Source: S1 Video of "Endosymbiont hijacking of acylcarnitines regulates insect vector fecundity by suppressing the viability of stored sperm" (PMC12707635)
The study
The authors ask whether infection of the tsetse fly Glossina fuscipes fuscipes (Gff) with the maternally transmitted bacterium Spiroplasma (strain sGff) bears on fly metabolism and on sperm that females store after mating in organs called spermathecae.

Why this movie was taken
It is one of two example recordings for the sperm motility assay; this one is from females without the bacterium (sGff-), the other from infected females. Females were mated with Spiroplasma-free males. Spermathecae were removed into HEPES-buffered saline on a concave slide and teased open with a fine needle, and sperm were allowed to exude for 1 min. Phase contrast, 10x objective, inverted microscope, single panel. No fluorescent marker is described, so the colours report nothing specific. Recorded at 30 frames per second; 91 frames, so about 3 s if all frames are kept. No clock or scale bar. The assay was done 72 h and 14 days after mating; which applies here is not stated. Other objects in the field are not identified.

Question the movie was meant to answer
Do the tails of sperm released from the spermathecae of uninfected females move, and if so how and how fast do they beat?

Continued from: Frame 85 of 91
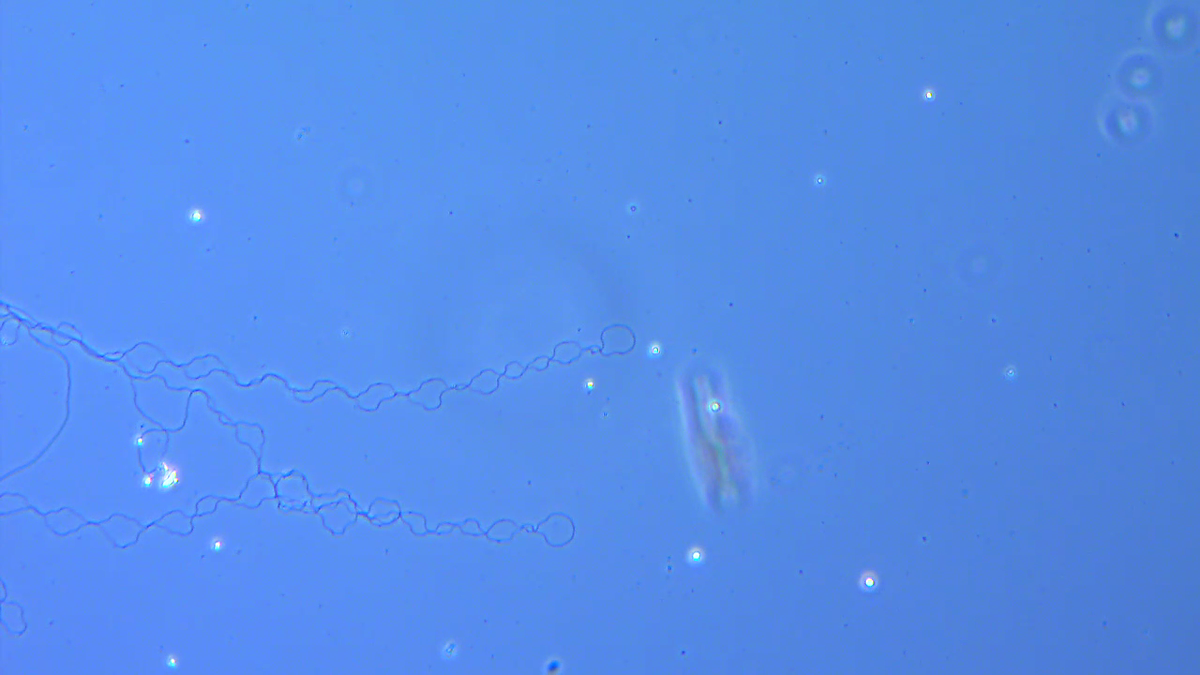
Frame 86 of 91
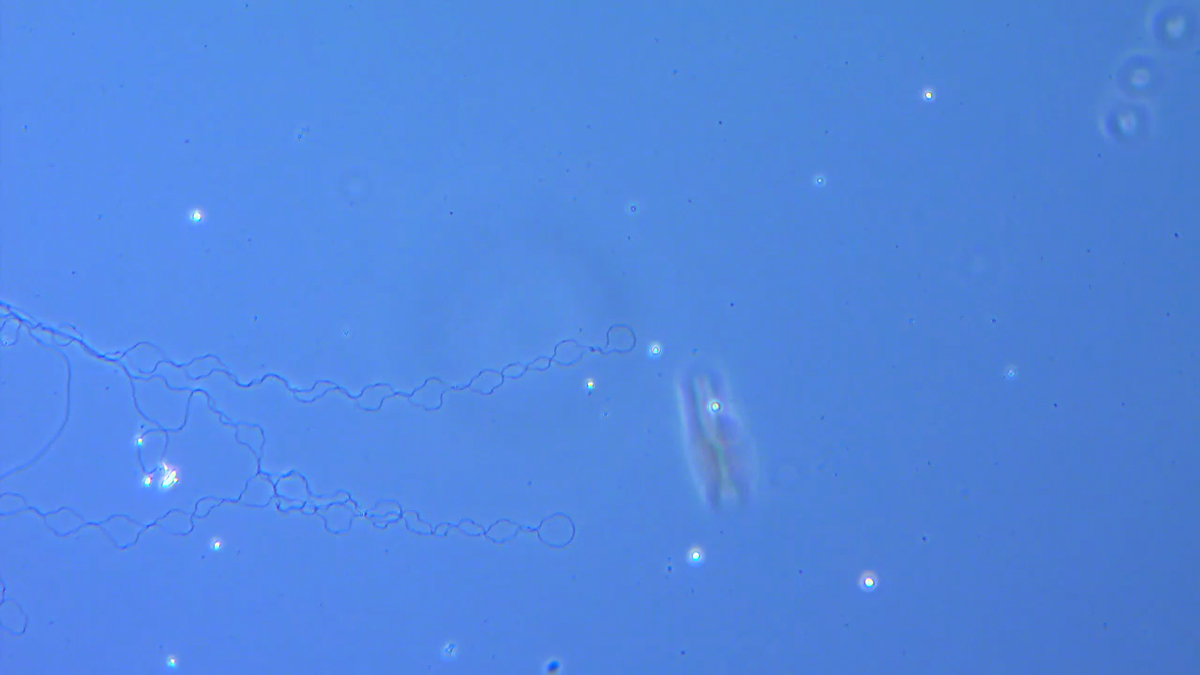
The tails make one more step of their beat, and the fine bends change while the larger layout holds. In the lower overlap, the strand beneath the rounded loop goes from a blurred, closely doubled edge to a clearer stepped line with small gaps. The crossings on either side stay put. This is probably beat-phase movement, with fast bending blurring the strand during the previous exposure, and not another rearrangement of the tangle.

The upper chain's end loop narrows in this single step, losing over a third of its enclosed area as its inner side draws out into a neck, while its far edge stays in place. So large a change within 1/30 s confirms that this loop's apparent size follows the beat. The smooth arc and the thread looped beside the bright clump barely change, while neighbouring stretches keep rippling. Those quiet parts may be under tension or stuck, or may lack active bending; the frames cannot separate these. No sperm advances.

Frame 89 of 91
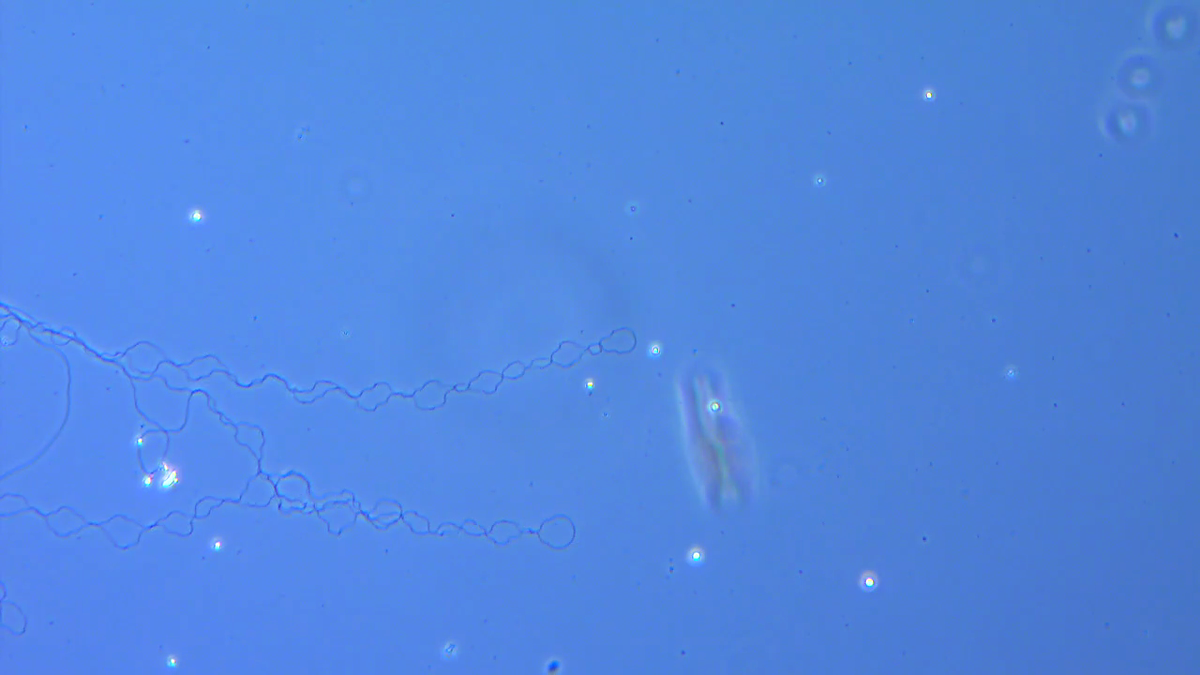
The tails complete about one more apparent beat cycle. In the lower overlap, the stepped, doubled strand beneath the rounded loop reshapes and returns close to its starting form, with its crossings in place. This supports the earlier reading that its change was beat phase, not rearrangement.

The return is incomplete elsewhere. In the upper chain, a larger loop well behind the turn loses a notch and stays rounder, while the end loop goes from a rounded form with a drawn-out neck to an elongated one without its far edge advancing. Its width falls as its length grows, so the folded tail probably bends differently without feeding more length into the turn. The mismatch fits a period between three and four frames, or slightly different rates in different tails; slow shifts of slack could add to it. Faster beating sampled too sparsely remains possible. The smooth arc and the thread beside the clump stay quiet, and no sperm advances.

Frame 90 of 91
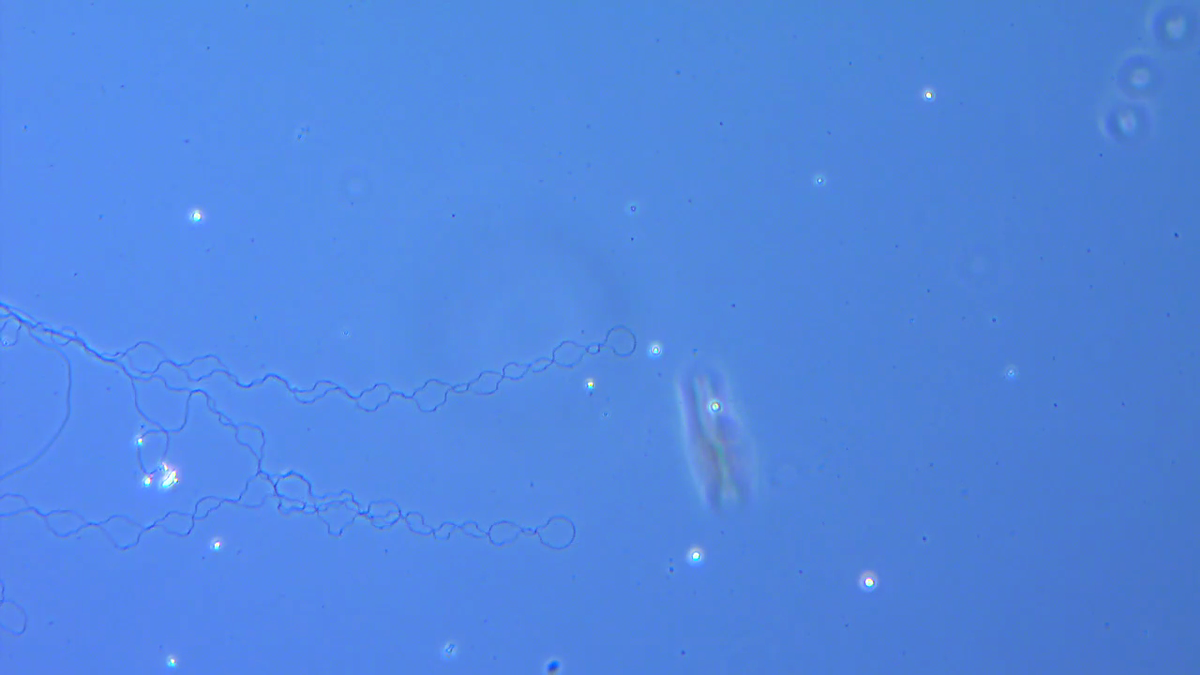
The flagella advance one more step in their beat, and the fine bends change while the folds and crossings hold. The upper chain's end loop returns from elongated to nearly round within about 1/30 s, with its far edge in place. Its elongation at the previous time point was therefore probably beat phase, and the incomplete return I noted there needs no shift of slack to explain it. Farther back in the same chain, rounder loops regain small corners, as expected if short bends are running along a held, folded tail.

In the lower overlap, the closely doubled strand beneath the rounded loop separates into two clearer lines with an open gap, and the lower folded end becomes less circular. The crossings stay put, so the tangle is not visibly rearranging. The smooth arc and the thread beside the clump remain quiet. Dynein-driven bending thus probably continues almost to the end of the recording, without headway and with the true beat rate still limited by sampling.

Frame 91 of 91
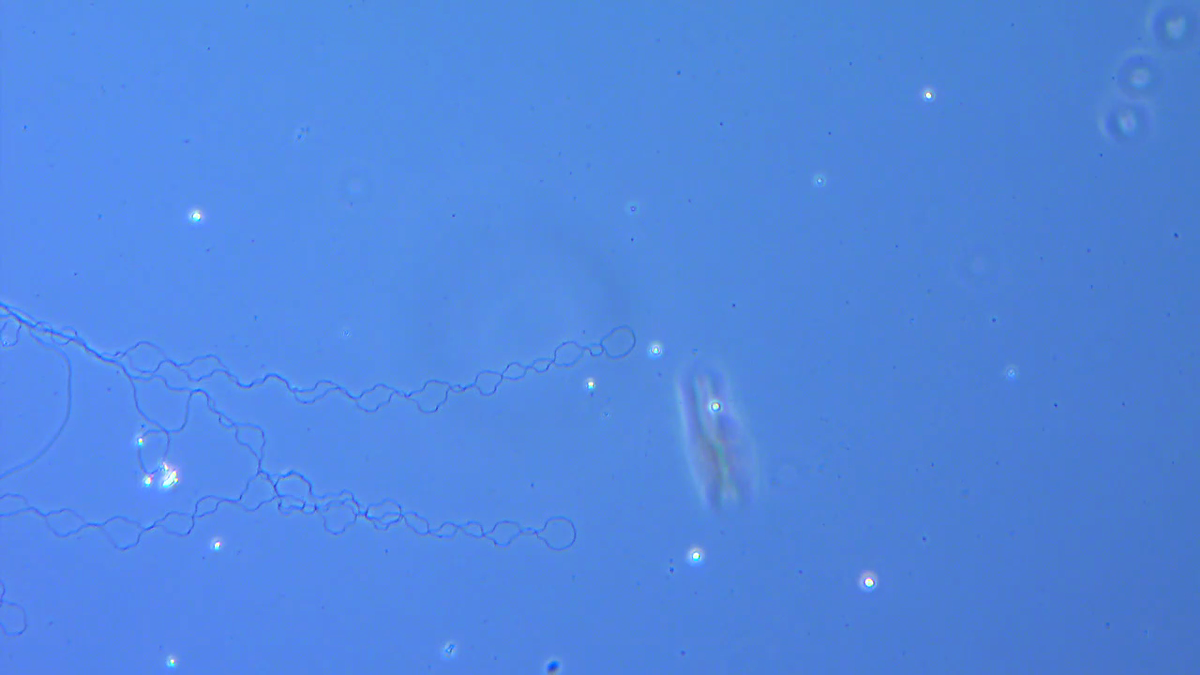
The flagella are still beating in the last frame: the upper chain's end loop swings from nearly round back to a slanted oval, the small loop behind it opens into a cup, and a loop farther back gains a corner on its lower side. In the lower chain, the loop before the turn becomes notched, while the turn itself stays round. The crossings hold, so short bends are probably still travelling through tails kept in place by folding or entanglement. The end loop has gone from oval to round to oval in two frames, which supports its shape being set by beat phase and shows that a fixed three-frame cycle does not fit.

Over about 3 s, then, sperm stored in this uninfected female show sustained tail bending with no visible slowing, so dynein probably still has ATP. The smooth arc stays quiet and no sperm swims free; the clearest net movement was the slide of overlapping tails back toward the bundle, now at rest. The apparent rate of 8 to 9 per second near the folded ends could hide a faster one, and whether infection changes it needs many more recordings at a higher frame rate.

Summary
Tsetse sperm freed from an uninfected female's spermathecae keep beating throughout this roughly 3 s recording. In flagella generally, ATP-driven dynein slides axonemal microtubules to make bends; that probably happens here, though no molecule is seen. The first steps (frames 1–4, 0–0.1 s) already show loops changing outline while nearby particles hold still. Fine, fast changes are superimposed on larger bends whose main crossings stay nearly in place. The main slow event is in the lower bundle: overlapping tails gather around one loop (frame 19, 0.6 s), separate (frames 34–49, 1.1–1.6 s) and gather again more than one loop width nearer the base (frame 79, 2.6 s). Their crossing moves toward the bundle by nearly two loop widths, against the outward drift of loose specks, and stops at about frame 78; strands are too crowded around frames 40–48 to follow singly. One tail probably slides back along another. The outer folded end of the lower chain swings sideways by more than a loop width, about twice as far as specks drift that way, and moves outward far less; the upper end gains no ground. Folding or entanglement probably holds the tails. Bending continues through frame 91 (3.0 s) without visible slowing, while one smooth arc stays quiet.

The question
This movie answers partly. The tails clearly move: frames 1–4 and 85–91 show rapid bending in separate chains, and frames 19–79 show that it persists. The beat appears as fine bends on a larger, nearly held pattern of loops, but wave direction was not resolved. Near the folded ends bends recur every three to four frames, an apparent 8 to 9 per second; farther back in the upper chain the apparent rate is 4 to 6. At 30 frames per second nothing above 15 per second can be read directly, and true rates near 21 or 39 would look like 9. An earlier study of the same fly measured a mean of 22 per second for stored sperm from uninfected males [PMC8478229], which would look like 8 here, so the faster rate is quite possible but not shown. The companion movie from infected females also shows beating tails, with the same sampling limit, and one recording of each cannot show an infection effect.

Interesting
First, paired strands outside the overlap keep large loops at nearly the same places from frame 1 to 91. If each pair is one folded flagellum, its large bends may be static or slow while small waves travel over them; mosquito sperm are known to superimpose short waves on long ones [PMC9934393]. I am moderately sure of the stable loops, less of the cause; recording single, untangled sperm at several hundred frames per second would separate real stability from aliasing.

Second, overlapping tails nest, slip and nest again one step farther back. Similar bend spacing might make tails click into register, and beating against a neighbour might help sperm move within the packed spermatheca. The one-way slide is clear, its function speculative; tracking isolated pairs, and immobilized sperm in the same flow, would test whether beating drives it.

Third, the smooth arc stays quiet while neighbours beat. It could be a stretched tail, a damaged sperm or a thread that is not sperm. I am sure it looks quiet, not why; DNA and tubulin staining, a viability dye, and cutting the strand to release tension could tell.

